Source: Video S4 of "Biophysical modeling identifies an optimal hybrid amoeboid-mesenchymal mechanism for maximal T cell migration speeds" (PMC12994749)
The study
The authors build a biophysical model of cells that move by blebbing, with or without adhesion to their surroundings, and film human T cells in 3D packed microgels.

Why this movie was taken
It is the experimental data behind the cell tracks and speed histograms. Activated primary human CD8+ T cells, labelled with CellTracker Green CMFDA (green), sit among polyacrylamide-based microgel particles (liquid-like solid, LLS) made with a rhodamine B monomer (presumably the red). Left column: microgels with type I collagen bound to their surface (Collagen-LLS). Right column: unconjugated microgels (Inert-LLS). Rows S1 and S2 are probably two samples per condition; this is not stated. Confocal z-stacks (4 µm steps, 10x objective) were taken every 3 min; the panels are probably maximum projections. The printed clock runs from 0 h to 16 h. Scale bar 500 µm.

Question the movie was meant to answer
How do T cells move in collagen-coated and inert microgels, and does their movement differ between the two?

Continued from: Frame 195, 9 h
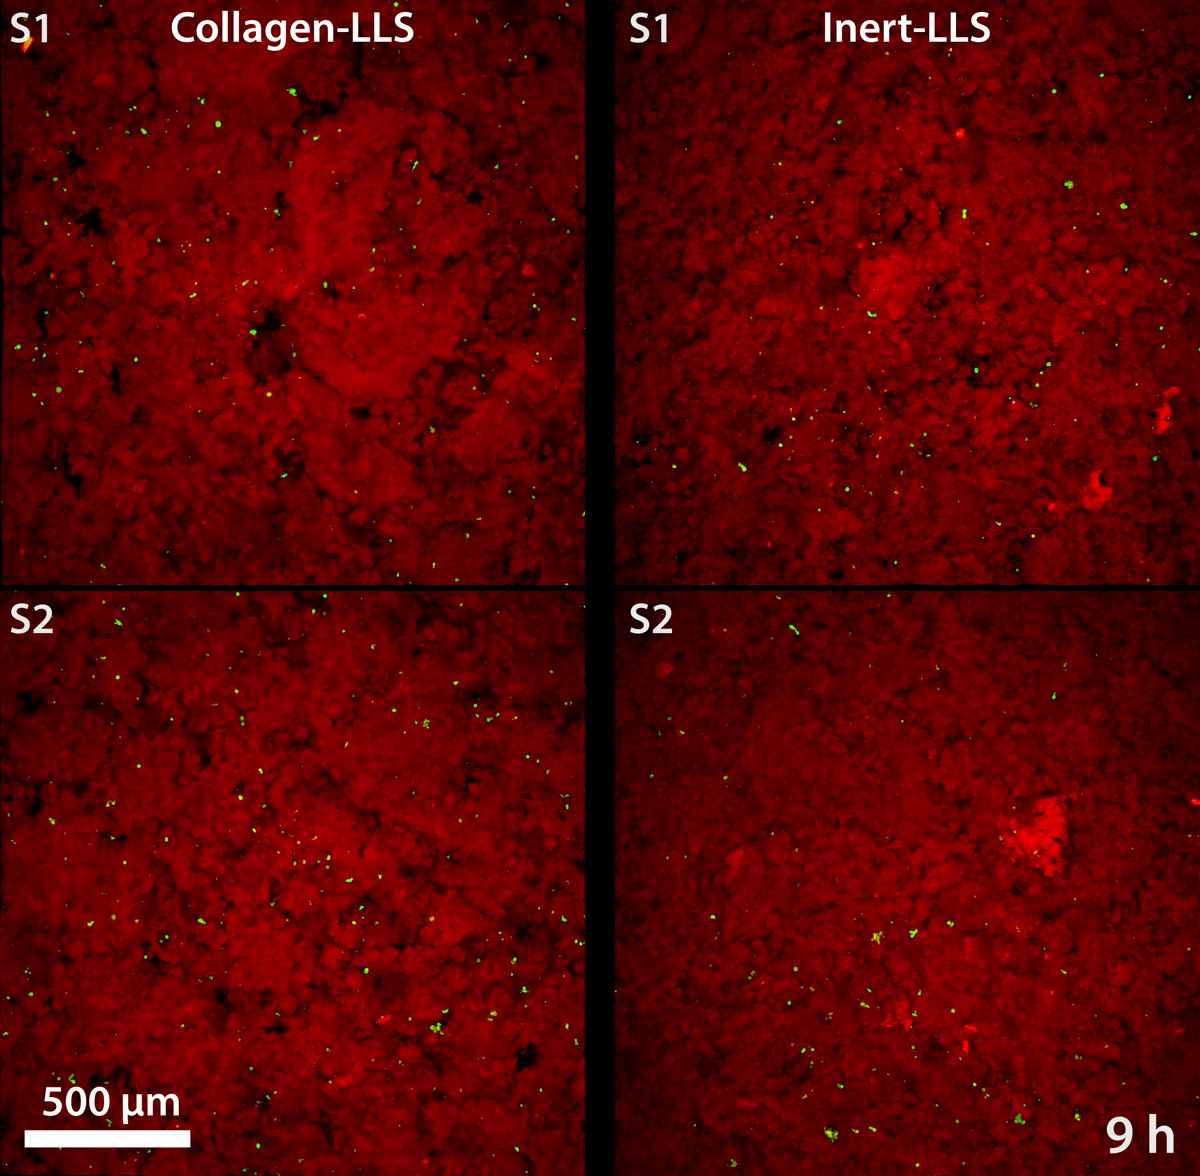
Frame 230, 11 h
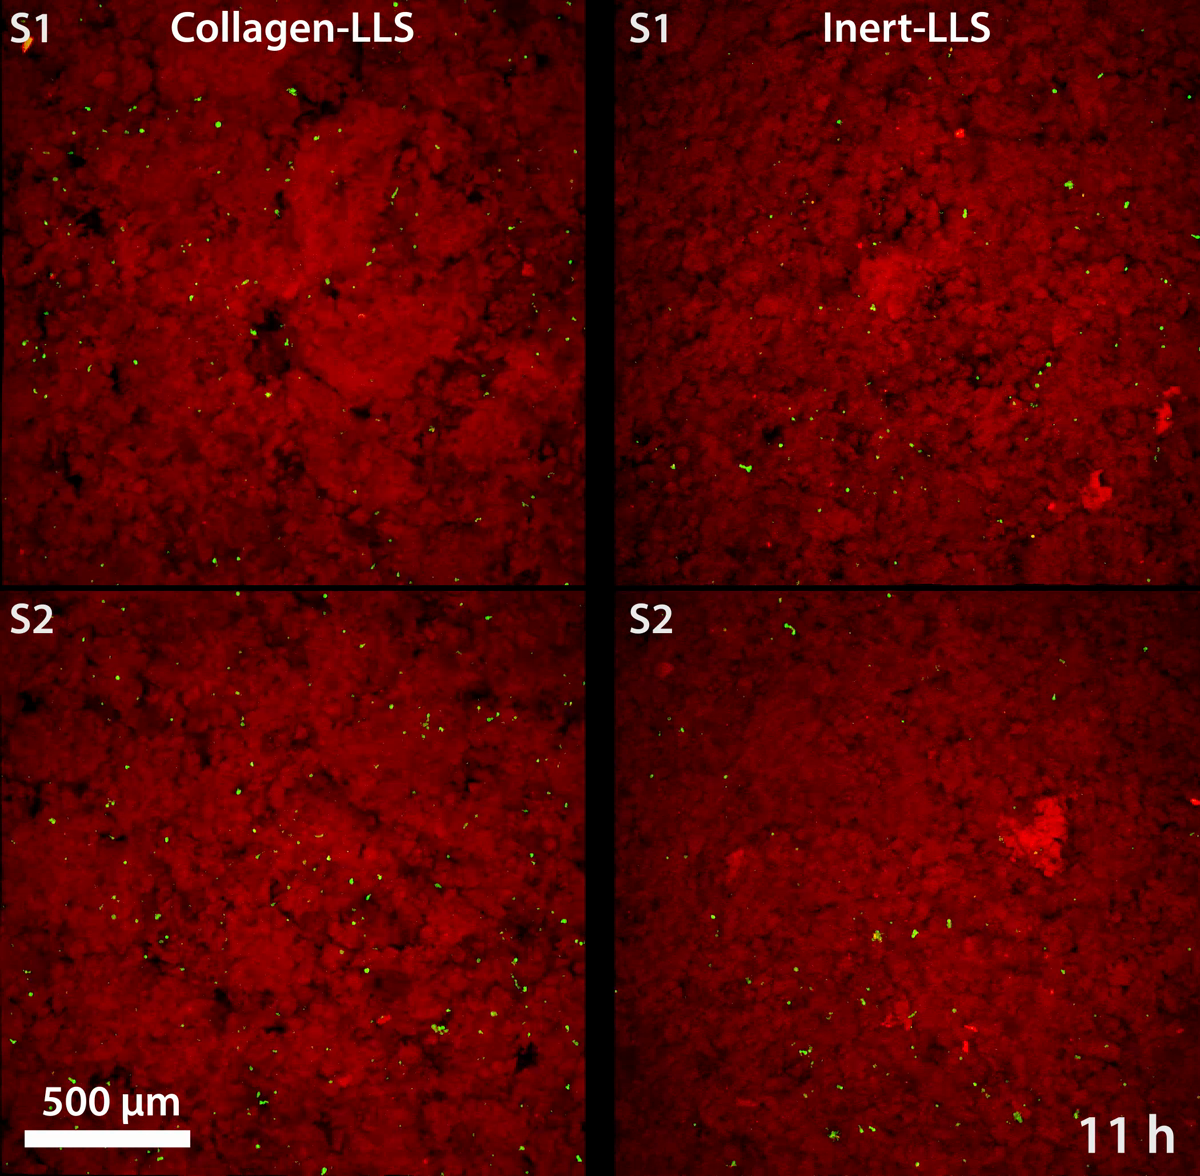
T cells on collagen keep running, pausing and changing partners at 11 h, while inert cells stay in place. About 28 collagen cells shift more than 60 µm within an hour, against one faint inert track. Near the lower edge of collagen S1 a bright cell travels about 160 µm in 36 minutes, roughly 4 µm/min. It pauses some ten minutes beside a stationary neighbour, then moves past. Contact can slow a cell without capturing it, or the pause may reflect a tight gap.

High in collagen S2 a cluster works as a meeting point. A cell arrives from the nearby gap and joins it, and later elongated cells leave its edge while a dimmer core remains. This exchange of whole cells fits reversible adhesion better than a single body falling apart, though the dim core could include dying cells. The low clump in S2 persists.

In inert S1 the low cell stretches again to about 47 µm while its centre shifts only about 10 µm. The bright clump near the dense gel pieces has faded to small fragments with about an eighth of its 3 h dye, so its cells have probably died. Inert S2's upper dumbbell stays put.

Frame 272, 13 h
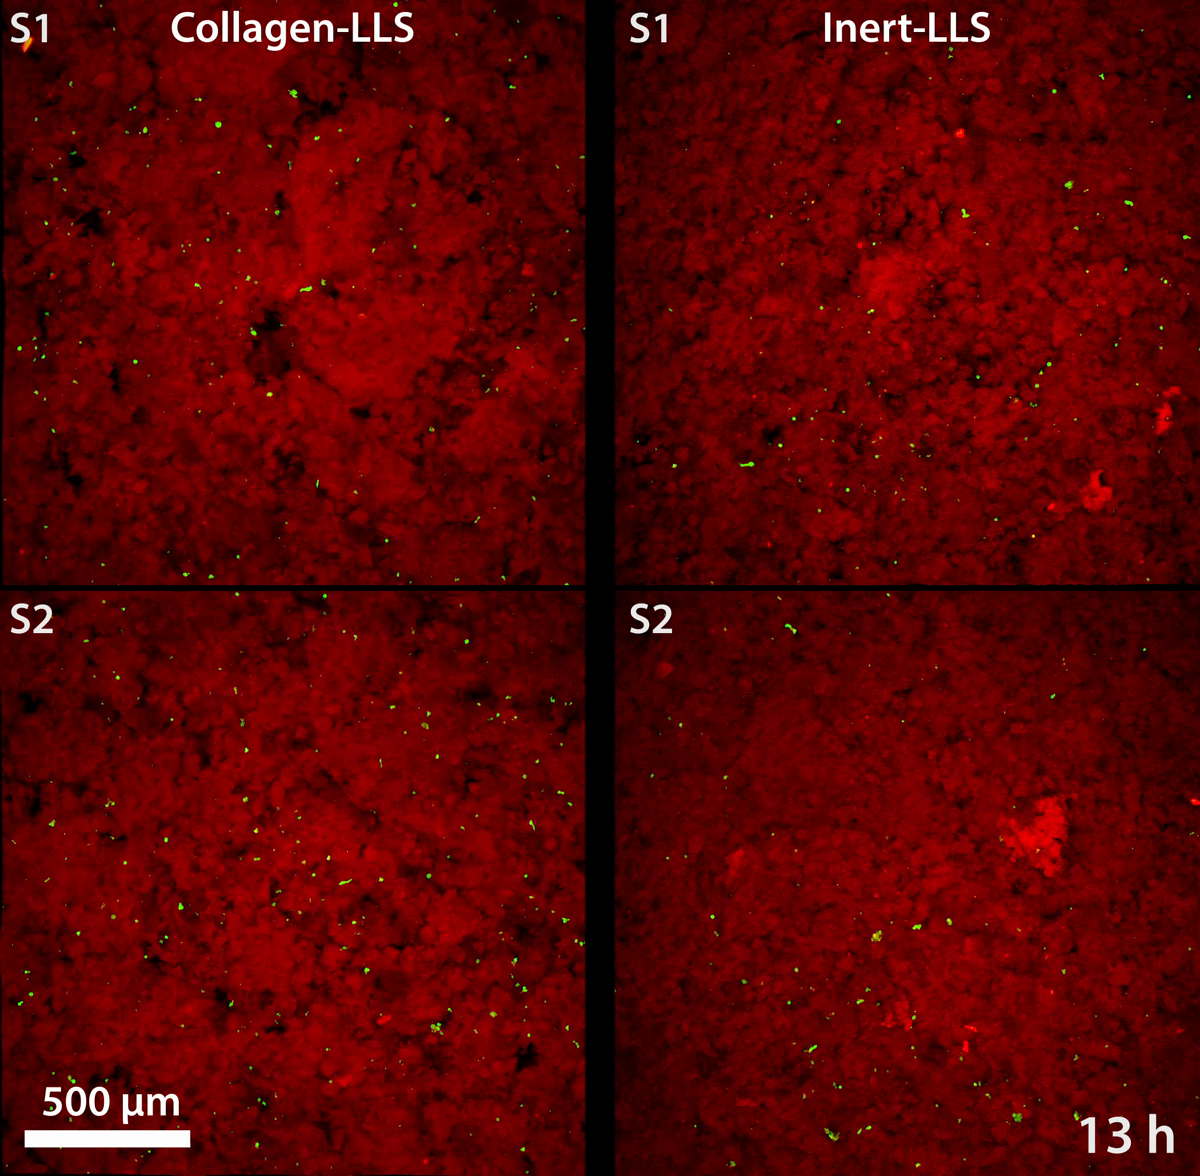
T cells on collagen are still migrating at 13 h, without any sign of tiring: about 30 shift more than 60 µm within an hour, one in S2 nearly 200 µm, and none does so in inert gel. The inert cells have not caught up after more than half a day, so a delay in starting does not explain the difference.

In collagen S1 a body enters the cleft between the dense lobes just above the large void at about 13 h and stretches to about 40 µm, roughly twice the length of a parked cell. It is probably a polarised T cell squeezing between particles, or two touching cells. In collagen S2 a bright cell in the central group also elongates, having stayed close to one site for hours. The bright cell beside the void and S2's low clump remain.

In inert S1 the bodies below the dense patch change shape but stay. The low cell stays stretched at nearly the same spot, so it is more likely deforming in place, or two associated cells, than passing through a gap. Continued shape change suggests that inert cells are alive and contractile but gain little purchase.

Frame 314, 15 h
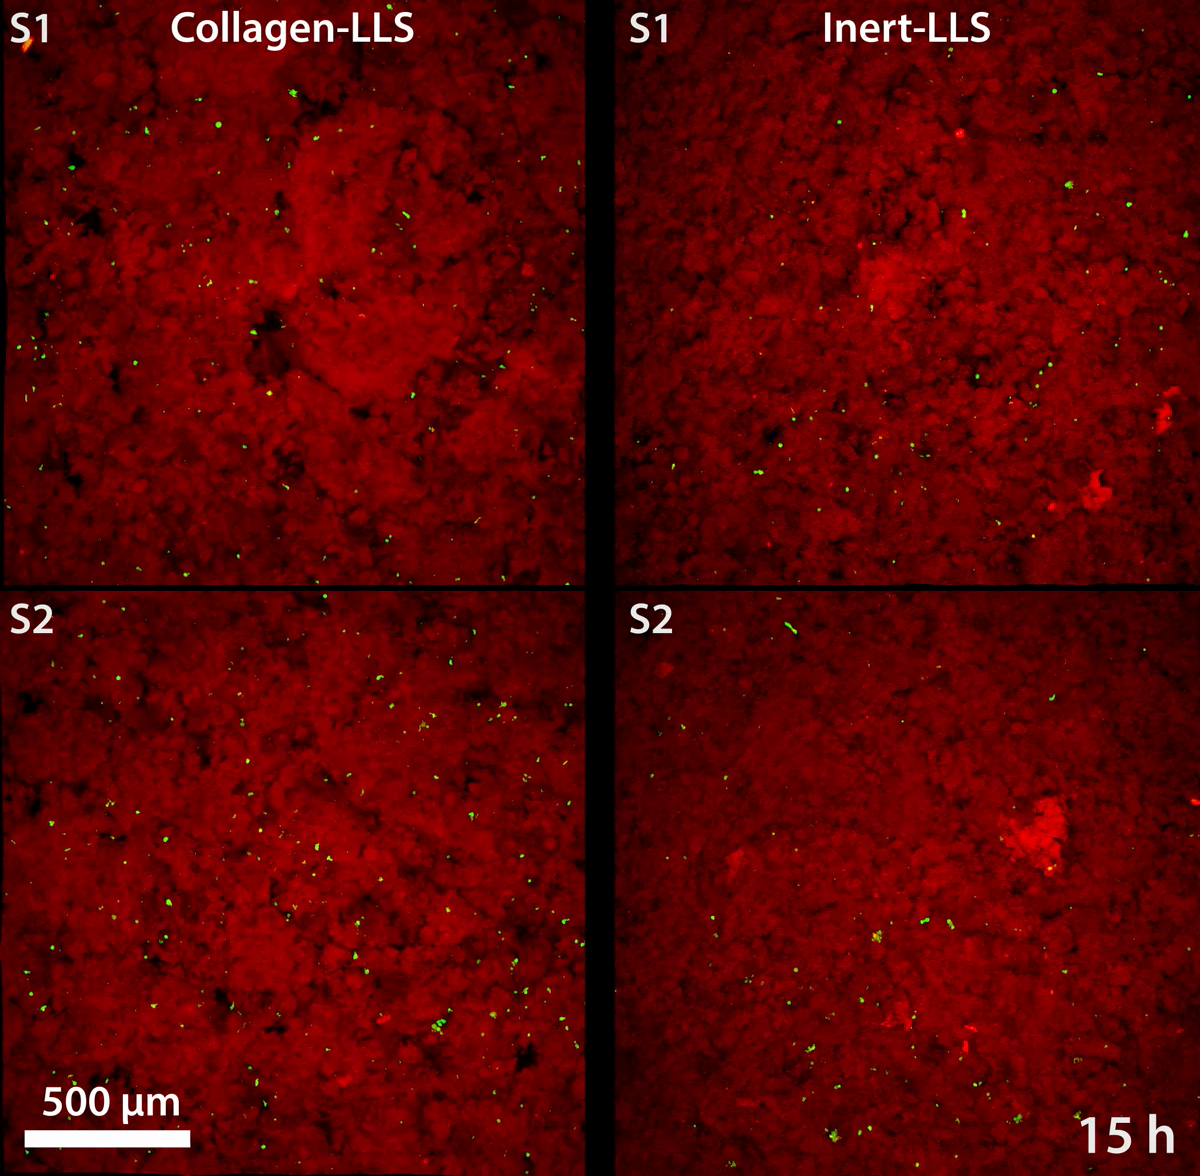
A T cell in collagen gel makes one of the clearest directed runs of the recording. The elongated body in the cleft above the large void in collagen S1 moves away from the void along the dense gel mass, covering about 240 µm in an hour, 4 µm/min. It ends at a small gap where another cell has long been parked, touches that cell, then turns back and wanders within about 60 µm. The run supports reading it as a polarised cell, though two moving together remain possible. Gap geometry may channel it, and the reversal argues against a steady gradient. It is not alone: about 33 collagen cells shift more than 60 µm within the hour, and none in inert gel.

In collagen S2 an elongated cell reaches the low clump at about 15 h and joins it.

In inert S1 the low cell stays stretched for most of the interval, then advances about 40 µm in under half an hour and shortens, as if it pulled in its rear. So an inert cell can complete a step but does not string steps into a run. Most bright cells in inert S2 and the cell beside the collagen S1 void stay put.

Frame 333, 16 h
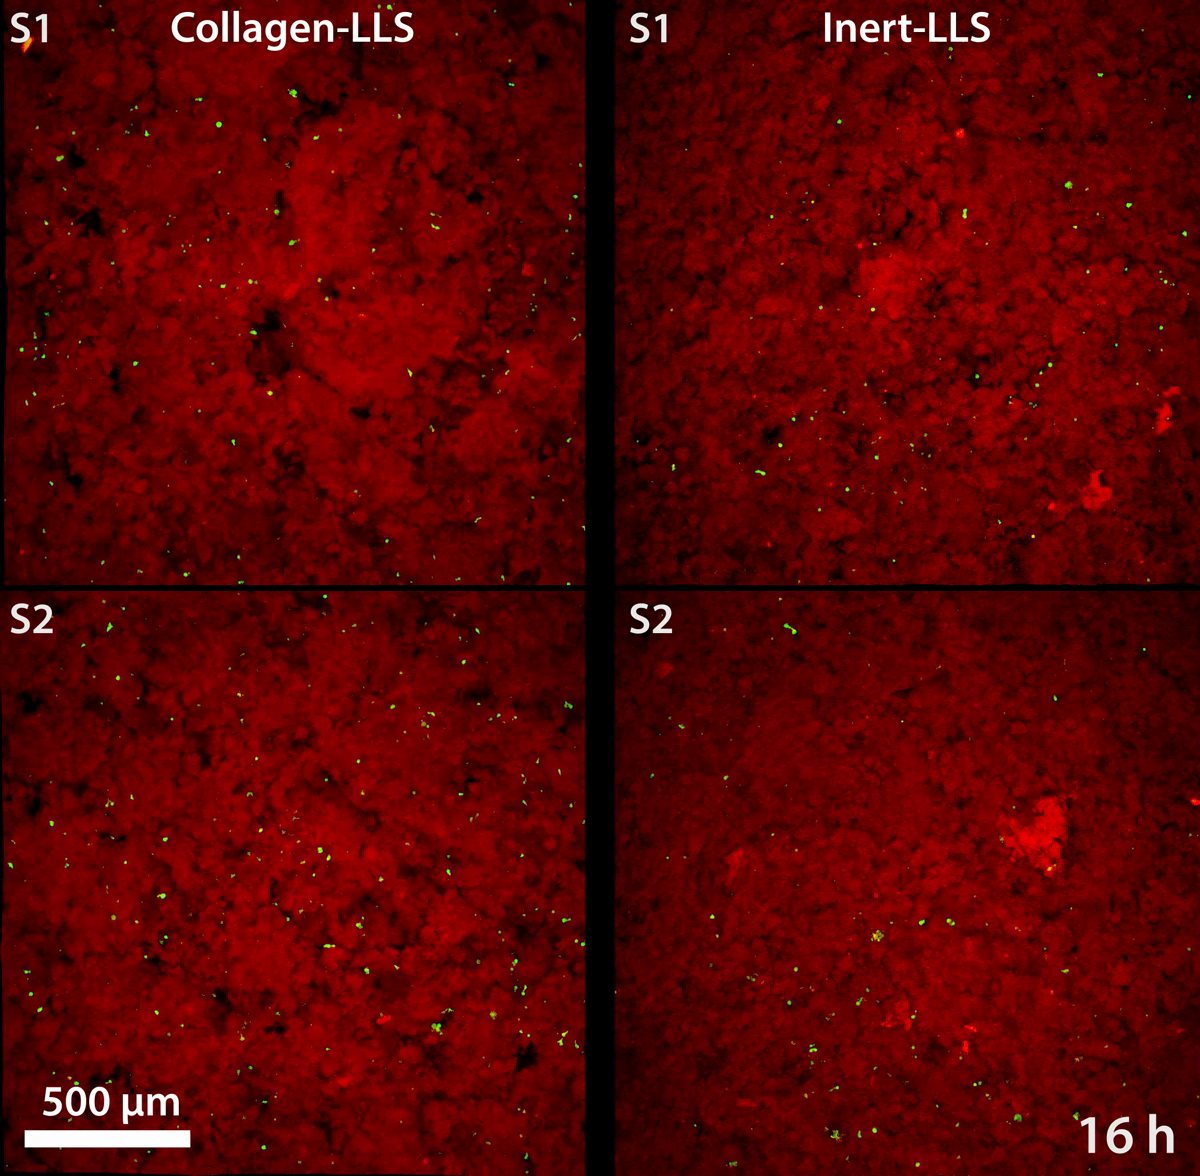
The recording ends with the same split: T cells on collagen crawl between pauses, and those in inert gel stay near their sites. In the final hour about 24 collagen cells shift more than 45 µm within 45 minutes, and no inert cell does.

In collagen S1 an elongated cell is still wandering beside the dense gel mass, fading from view and returning, perhaps by moving in depth. It is probably the one that ran there earlier. The other cell on that boundary has been parked in its small gap since the start, so two cells here do not show a shared route.

In collagen S2 a bright cell in the central group stretches and shortens while touching a stationary neighbour. The visitor leaves the low clump after about 45 minutes as an elongated cell, and the core stays. Contacts thus hold some cells for hours and others only briefly.

In inert S1 the low cell stays near where it shortened, and inert S2's upper dumbbell changes shape without leaving. Sixteen hours without added collagen have not stopped cells from deforming, but have kept nearly all of them from travelling. That points to traction as the missing part, though packing or survival may also differ.

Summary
Activated CD8+ T cells in packed microgel can probably move by pushing actin-driven protrusions or pressure-driven blebs into the gaps between particles, gaining traction from collagen adhesion or from bracing. Neither mechanism is resolved here. The gel bed itself does not drift. From the first two hours to the end, cells on collagen alternate runs with pauses. In each interval of roughly two hours, about 25–40 of them shift more than 60 µm within an hour, with the best runs about 120–290 µm and a typical speed near 3 µm/min while moving. In inert gel at most two do so per interval. Their cells change shape, swap contacts and creep by tens of micrometres, as the low inert S1 cell does. Both gels hold many cells parked for 16 h. A body parked in a collagen S2 gap lost most of its dye within 3 minutes at about 8.2 h, probably by lysis. At 13–14 h one collagen S1 cell ran about 240 µm in an hour, touched a parked cell and turned back. No shared direction emerged.

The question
The movie answers it clearly at the level of displacement. T cells in collagen-coated microgel migrate and T cells in inert microgel mostly do not, through all 16 h. Collagen S1 and the inert fields hold similar numbers of cells, yet in a typical hour about a quarter of occupied positions are vacated on collagen and about a tenth in inert gel, where many of those are local wobble or loss of dye. One inert S2 cell did move about 100 µm in 12 minutes just after 2 h, so added collagen may not be absolutely required, but it is rare, and an open channel or flow could explain it. The likely reason is that inert cells deform but slip, while collagen-binding integrins turn the same activity into travel. Only two fields per condition are shown, and differences in packing, depth or survival are not excluded. The 2D view underestimates motion in depth. Blebs are unresolved, so the movie does not say how cells push forward.

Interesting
First, inert cells stay active without travelling: the low inert S1 cell stretches to about 50 µm and shortens again, yet ends only about 95 µm from its start after 16 h. I am confident of the observation, moderately of poor traction as the cause. Blocking α1β1 and α2β1 in collagen gel, and imaging the cortex at higher magnification, would test whether it reproduces this behaviour.

Second, parked cells are common in both gels, for example beside the collagen S1 void and near the top of inert S2, and some parked bodies lose their dye within 3 minutes with no cell left beside them. They could be a quiescent, trapped or dying subset, which would skew average speeds. I am confident they stay put, less so of lysis. A viability dye with activation markers would separate these.

Third, clumps in collagen S2 act as stopping places: cells join and leave the upper one between 9 and 11 h, and a visitor stays at the lower one for about 45 minutes near 15 h, while its core persists. Adhesion between T cells may compete with migration. My confidence is high for the exchange, low for the cause. Blocking LFA-1 would test it.

